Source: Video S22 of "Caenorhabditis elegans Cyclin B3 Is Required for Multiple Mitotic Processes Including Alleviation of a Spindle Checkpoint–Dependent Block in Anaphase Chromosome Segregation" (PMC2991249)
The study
The authors deplete CYB-3 by feeding RNAi and film the first divisions of the embryo, comparing chromosomes, spindles, checkpoint proteins and the motor dynein with controls and with other depletions.

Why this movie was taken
It is a comparison condition in the dynein experiments. A one-cell embryo from an OD203 hermaphrodite treated with smc-4(RNAi) is filmed live; SMC-4 is a condensin subunit needed for mitotic chromosome condensation. The strain carries GFP::DHC-1 (dynein heavy chain, green) and mCherry::histone H2B (chromosomes); this movie appears to show the GFP channel only, and the next video adds chromosomes. Single panel; parts of neighbouring embryos are also in view. Spinning disk confocal, 60x lens, 1 µm z-sections; the methods give 30 s between images for live imaging, not confirmed for this file. Playback 2.5 frames/s. No clock or scale bar is visible in the frames supplied.

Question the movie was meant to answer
Where is GFP::DHC-1 during the first mitosis when SMC-4 is depleted, and does its distribution change over time?

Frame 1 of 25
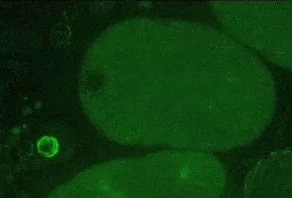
The subject is a one-cell C. elegans embryo, where cytoplasmic dynein, a minus-end-directed microtubule motor, helps bring the pronuclei together, position centrosomes and build the spindle. In other work on this embryo, dynein also pulls on astral microtubules from the cortex and is recruited to kinetochores, mainly when attachments are incomplete, and it leaves as they mature. SMC-4 is the ATPase core of condensin, so its depletion should leave chromosomes poorly condensed and mechanically soft. The movie asks whether GFP::DHC-1 still reaches the spindle and chromosomes of such a cell, and whether it leaves on schedule.

The embryo appears to be in interphase or early prophase, before spindle assembly: GFP::DHC-1 is spread almost evenly through the cytoplasm, with no spindle, paired centrosomal foci or clear cortical enrichment in this plane. A small area near one end excludes the motor and is probably a pronucleus with its envelope intact; which parent it came from cannot be told without the histone channel, and the other may lie out of focus. The embryo below holds two brighter concentrations, plausibly spindle poles or centrosomes, suggesting the reporter can mark mitotic structures. The intense ring outside the embryo is not part of its division, and its identity is uncertain.

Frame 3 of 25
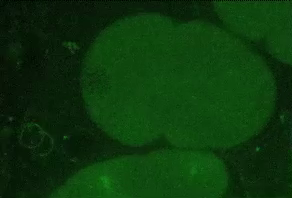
The embryo is contracting its cortex into what is most likely a pseudocleavage furrow. The shallow flattening already present on both sides at the start deepens, frame by frame, into opposed notches that pinch the cell slightly off-centre. In other work on this embryo, actomyosin flows toward the anterior during polarisation, and the transient furrow forms near the border between the contractile anterior and the relaxing posterior cortex. Cytokinesis is the alternative, but it fits less well, because no separated spindle poles or second nucleus is visible and a pronucleus still seems to sit at one end. If that reading is right, the notches should relax before mitosis.

Dynein does not visibly follow the contraction: GFP::DHC-1 stays diffuse, with no clear enrichment at the furrow. The pronucleus still excludes the motor, though less sharply, probably because of focus, and has barely moved inward, so there is no clear sign of migration yet. The neighbour below keeps its two dynein foci.

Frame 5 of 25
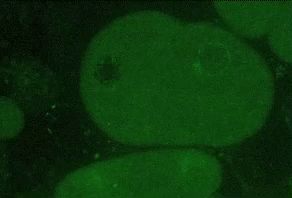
The embryo is relaxing its furrow and preparing to bring its pronuclei together. One notch is gone and the opposite one is blunter, which supports pseudocleavage rather than cytokinesis.

A second pronucleus now stands out in the opposite half. GFP::DHC-1 outlines its envelope and gathers in a bright focus on the side facing its partner. This is probably the oocyte pronucleus: the companion histone recording of this same embryo shows a compact bright body at the nearby margin, where a polar body would lie, so that end is likely anterior. In other work, envelope-anchored dynein walks toward microtubule minus ends and so draws the oocyte pronucleus toward the sperm centrosomes. A focus on its leading side fits dynein engaging the incoming microtubules, although a centrosome or passing material in this plane could look similar. The rim was barely visible one frame earlier, so recruitment and a move into focus cannot be separated.

The other pronucleus, probably paternal, has moved slightly inward, suggesting migration has begun. It excludes the motor more sharply but lacks a clear dynein rim. SMC-4 depletion therefore does not prevent dynein from localising to an envelope. The neighbour's foci have dimmed, from mitotic progression or focus.

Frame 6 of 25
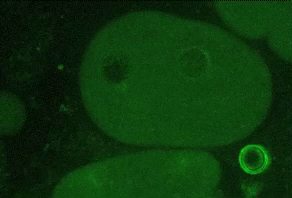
The two pronuclei are now migrating toward each other as the pseudocleavage furrow relaxes to a slight flattening. The rimmed pronucleus covers about two and a half times the distance of its partner, which has also left its end of the cell. Dynein walking along microtubules toward the centrosomes is the likely driver.

This unequal movement fits a maternal identity for the rimmed pronucleus. In other work the two pronuclei first approach slowly, then accelerate, and meet in the posterior half because the sperm pronucleus, loaded with its two asters, feels about five times more drag (PMC5838244). A small GFP::DHC-1 patch now beside the slower pronucleus, on its inner side, could be a centrosome, which would agree with a paternal pronucleus at the posterior end. The focus seen earlier beside the rimmed pronucleus is gone from this plane, and its envelope signal is now clearest on the trailing side; focus could explain both changes.

Both pronuclei still exclude cytoplasmic dynein, so nuclear envelope breakdown has not begun. Migration is evidently possible after smc-4(RNAi).

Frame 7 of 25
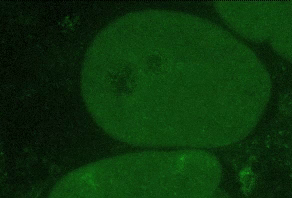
The pronuclei are closing fast. The rimmed pronucleus has run inward by about a fifth of the embryo's length, some three times as far as its partner, halving the distance between their centres. They are converging well off-centre, in the slower pronucleus's half. In other work, the oocyte pronucleus accelerates along sperm astral microtubules and meets the sperm pronucleus in the posterior half (PMC5838244). The fast one is therefore probably maternal, and the slow one's end posterior. Dynein pulling it toward the centrosomes remains the likely motor.

The dynein rim and the patch beside the slower pronucleus are now faint, with only a dim smudge trailing the maternal pronucleus, but the focal plane has probably shifted, so this is not evidence that dynein left. Both pronuclei still exclude GFP::DHC-1, though with blurred edges, so envelope breakdown is not evident. The furrow has smoothed away before mitosis, as predicted for pseudocleavage. The neighbour's foci are clearer again, so their earlier dimming was probably focal.

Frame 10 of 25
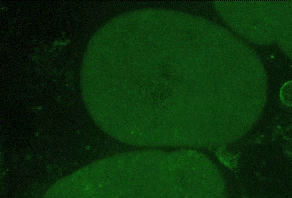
The pronuclei have met, and the joined pair is now moving to the cell centre and turning. They touch one frame after the previous view, still about 30% of the embryo's length from the presumed posterior end; the pair then shifts to about 43%. The line joining them swings from roughly 30° to roughly 60° off the long axis. In other work, the joined pronuclei and both asters move to the cell centre together (PMC5838244), as dynein pulls on astral microtubules and brings the centrosomes, which flank the contact zone between the pronuclei, onto the long axis. That probably happens here, although no centrosomes are resolved.

GFP::DHC-1 briefly reappears as a patch on the presumed maternal pronucleus's anterior side, then as a thin partial rim, so its earlier loss was probably focal.

By the end the rim is gone and dynein exclusion is weaker. The envelopes are probably still intact, because the companion histone channel still shows two full, round nuclei at that moment, so a shift of plane is the likelier cause. No spindle or chromosome-associated dynein is visible yet, and condensin depletion has not blocked pronuclear meeting or centration.

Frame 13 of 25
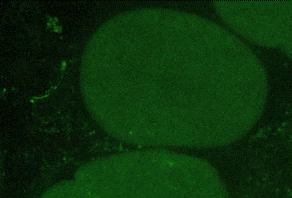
The joined pronuclei finish centring and then probably break down their envelopes. Both exclude GFP::DHC-1 clearly again one frame after the last view. The pair turns to about 70° off the long axis and settles just short of mid-length, as expected if balanced pulling on astral microtubules holds it there, though no asters or centrosomes are resolved.

The excluded zones then blur into one patch, and by the end dynein is back to almost the cytoplasmic level there. Dynein is too large to enter an intact nucleus readily, so this should report permeable envelopes. The companion histone channel supports that reading: over the same interval diffuse nuclear histone is lost, a standard sign of envelope breakdown (PMC9273622), and the chromatin draws into small irregular masses. Dynein does not yet accumulate on chromosomes or a spindle.

The neighbour's outline becomes indented near one end. Its two dynein foci both lie on the same side of that indentation, so it need not be a furrow between them; a boundary with another cell is as likely.

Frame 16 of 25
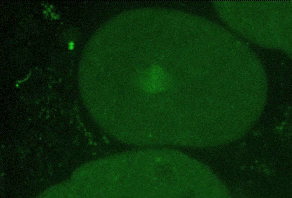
The embryo has entered mitosis, and dynein is now loading onto the forming spindle and probably the chromosomes. The exclusion is gone one frame after the last view, and the first gain is already faintly visible: GFP::DHC-1 is about a tenth above the cytoplasm over the chromatin that came from the presumed paternal pronucleus, but hardly raised over the maternal set. One frame later the enrichment is about 1.3-fold and by the end about 1.5-fold, so dynein accumulates within a frame or two of envelope breakdown. In other embryos dynein is also among the last proteins to arrive, after tubulin, and gathers mainly through spindle microtubules and then kinetochores (PMC9273622).

Dynein first forms two lobes stacked across the long axis, matching the two parental chromosome sets, with signal spreading along that axis well beyond the chromatin. By the end the lobes have merged into one brighter, compact mass with a dim surround, still wider than the chromosomes in the companion histone channel. Much of it is therefore probably on spindle microtubules, with kinetochore dynein mixed in. No distinct poles or plate are resolved. SMC-4 depletion does not block this recruitment; its release remains to be seen.

In the neighbour, a dynein-excluding nucleus becomes distinct beside one focus, as expected after division.

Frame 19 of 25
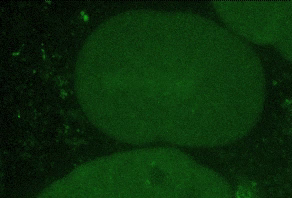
The embryo goes from a compact metaphase-like state into anaphase, and dynein leaves the middle of the division apparatus. GFP::DHC-1 holds its bright central mass for one more frame, then abruptly stretches into a tapered streak along the long axis and dims. One frame later only faint signal remains, mostly as two patches lying apart on that axis. Spindle elongation, with cortical dynein pulling on the asters, would explain the stretch, although no cortical enrichment is visible. The loss probably reflects dynein unloading from kinetochores and spindle at mitotic exit; defocus may exaggerate it.

The companion histone channel shows where this dynein sits. The streak spans over 40% of the embryo's length, about three times the length of the chromatin, so most of it lies along the spindle rather than on stretched chromosomes. The two patches flank the chromatin toward the poles. The chromatin itself pulls into two lobes that stay joined, as expected without condensin. Condensin loss therefore blocks neither dynein release nor spindle elongation, but it does impair chromosome separation.

The cell now flattens on one side and notches on the other, so cytokinesis is probably starting.

The neighbour's nucleus now has a dynein focus on each of two sides, probably duplicated centrosomes.

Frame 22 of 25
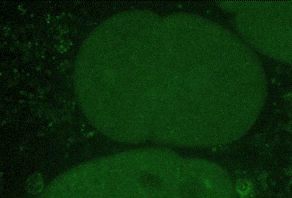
The embryo is starting cytokinesis while its spindle poles move apart and its chromosomes do not. Opposed notches form on both sides within one frame, and the one on the side flattened earlier then deepens modestly. In other work, spindle signals activate RhoA between the segregated chromatin, and an actomyosin ring contracts there.

The faint dynein patches are at first about 40% of the embryo's length apart, so they probably mark the regions of the separated spindle poles. In the companion histone channel the two chromatin lobes between them stay joined and stop at about 10% of the embryo's length; in the control recording of this series the two sets are nearly twice as far apart four frames after they split. Bridged chromatin therefore stays near the division plane while the poles elongate past it. In other work, condensin depletion leaves such bridges in this embryo (PMC5820297).

The furrow lies off-centre, and the dynein patches are shifted toward the same end. This fits unequal cortical pulling that displaces the spindle posteriorly, which would make the smaller side posterior.

The patches fade further, supporting dynein release, although one remains faintly visible. No reforming nucleus yet excludes dynein.

In the neighbour, a second exclusion zone with a bright dynein focus appears. It belongs to a third nucleus entering view, so that embryo probably holds several cells.

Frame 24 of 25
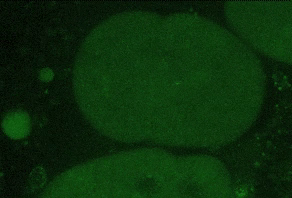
The embryo makes little headway in cytokinesis: the opposed notches persist at about 3-5% of the embryo's width, and the upper one mainly broadens. The ring may be slowed, for example by the chromatin bridge lying near its plane, but a short pause or a plane grazing the furrow could look the same. The neighbour's dynein focus also fades from view, so a focal shift is plausible.

GFP::DHC-1 is almost evenly cytoplasmic, with faint, poorly bounded patches toward the former poles. The motor does not visibly reload onto chromosomes or spindle after its anaphase loss. In the last image a very faint exclusion zone lies between the upper notch and mid-width. It coincides with the joined chromatin in the companion histone channel, which is spreading out and has shifted toward that side of the furrow, so a nuclear envelope is probably beginning to reform around it. A tiny bright streak appears at mid-width, on the larger side of the furrow, in the last image only. It lies well away from the chromatin, so it could be dynein on remnant microtubules or a passing particle, but not on a bridge.

In the neighbour, two dynein-excluding nuclei now lie on opposite sides of its second indentation, probably in adjacent cells.

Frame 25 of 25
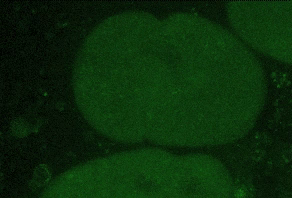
The embryo resumes or continues cytokinesis, so the stall I suggested at frame 24 now looks less likely. Both notches sharpen, and the upper one cuts to about 5-6% of the embryo's width, as a contracting actomyosin ring would do. Bright bodies outside the embryo fade at the same moment, however, so a focal shift may exaggerate the change. Division is incomplete when the movie ends.

GFP::DHC-1 remains almost evenly cytoplasmic, with no renewed spindle or chromosome accumulation. The zone excluding dynein just inside the upper furrow is now clearer, about 8% below the cytoplasm. It matches the chromatin in the companion histone channel: a single elongated, swelling mass, still joined, lying across the furrow plane. The likeliest reading is a nucleus, or two fused ones, reforming around chromosomes that never separated, held where the ring must close. A tiny speck persists near the earlier streak, away from this chromatin, so its identity stays open.

Overall, after smc-4(RNAi), dynein marks an envelope, accumulates on the mitotic apparatus, then largely disperses by anaphase although the chromatin stays joined: its distribution clearly changes over time.

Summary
Dynein moves toward microtubule minus ends, helping join pronuclei, centre them and build the spindle. Times assume the unconfirmed 30 s interval.

The embryo pinched in probable pseudocleavage and relaxed (frames 1–7, 0–3 min). A dynein-rimmed pronucleus, probably maternal, ran toward its slower partner; they met near the presumed posterior at frame 8 (about 3.5 min), then centred and turned until about frame 12 (5.5 min), as expected from dynein pulling on microtubules.

The pair's exclusion of GFP::DHC-1 faded by frame 13 (6 min) as diffuse nuclear histone was lost in the companion video of this same embryo, so the envelopes were breaking down. Dynein then gathered, faintly at frame 14 and as two lobes that merged into a central mass about 1.5 times the cytoplasm by frame 16 (7.5 min). That mass stretched along the long axis and dimmed, leaving two faint patches at frame 19 (9 min), consistent with anaphase. The patches moved to about 40% of the embryo's length apart, while the histone channel shows chromatin lobes that stayed joined only about 10% apart. An off-centre furrow formed and deepened slowly, and the joined chromatin began to exclude dynein again beside it. Cytokinesis was incomplete at frame 25 (12 min). Condensin depletion blocked no visible step before anaphase; it left chromosome separation incomplete.

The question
The movie answers the question for one embryo. GFP::DHC-1 clearly changes distribution: diffuse with a partial envelope rim (frames 5–6), nearly even at envelope breakdown (frame 13), concentrated in the central mitotic region (frames 15–17), stretched and dimming (frame 18), then faint patches toward the poles (frames 19–22) and mostly cytoplasmic (frames 23–25). Dynein is therefore recruited and largely released after smc-4(RNAi), even though the chromatin fails to separate. The mass and streak extend well beyond the chromatin, so much of this dynein is probably on spindle microtubules; kinetochore dynein cannot be isolated. In the single control recording, exclusion also fades five frames after the pronuclei meet, accumulation follows by one to two frames, and the stretch comes one frame earlier than here; a small bright focus beyond the anterior chromosomes lasts three frames longer. No large change in recruitment or release timing is evident, but one embryo each, focus shifts and an unconfirmed interval prevent a quantitative verdict.

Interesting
1. Dynein leaves while the two chromatin lobes are still joined. Its release may follow microtubule attachment or mitotic exit rather than completed separation. Confidence is moderate for the observation, low for the cause. A kinetochore marker with dynein, at faster intervals and in several embryos, would separate kinetochore from spindle loss.

2. The probable maternal pronucleus carries a dynein rim, clearest on its trailing side in frame 6, while its partner has only a nearby patch. The migrating pronucleus in the control is also outlined by dynein specks, so this is probably not a condensin effect. The envelopes might recruit dynein unequally or microtubules might arrange it. Confidence is low, because focus varies. Full z-stacks with envelope and centrosome markers, with and without the envelope anchor ZYG-12, would test this.

3. A dynein-excluding zone forms at frames 24–25 over joined chromatin that lies across the furrow plane, while the furrow remains shallow. A nucleus is probably reforming around unseparated chromosomes in the path of the ring. In another smc-4(RNAi) recording of this series, the two nuclei also reform close to the furrow. Confidence is moderate for the position, low for any effect on closure. Longer histone and membrane imaging, with laser cutting of the bridge, would show whether trapped chromatin slows closure.

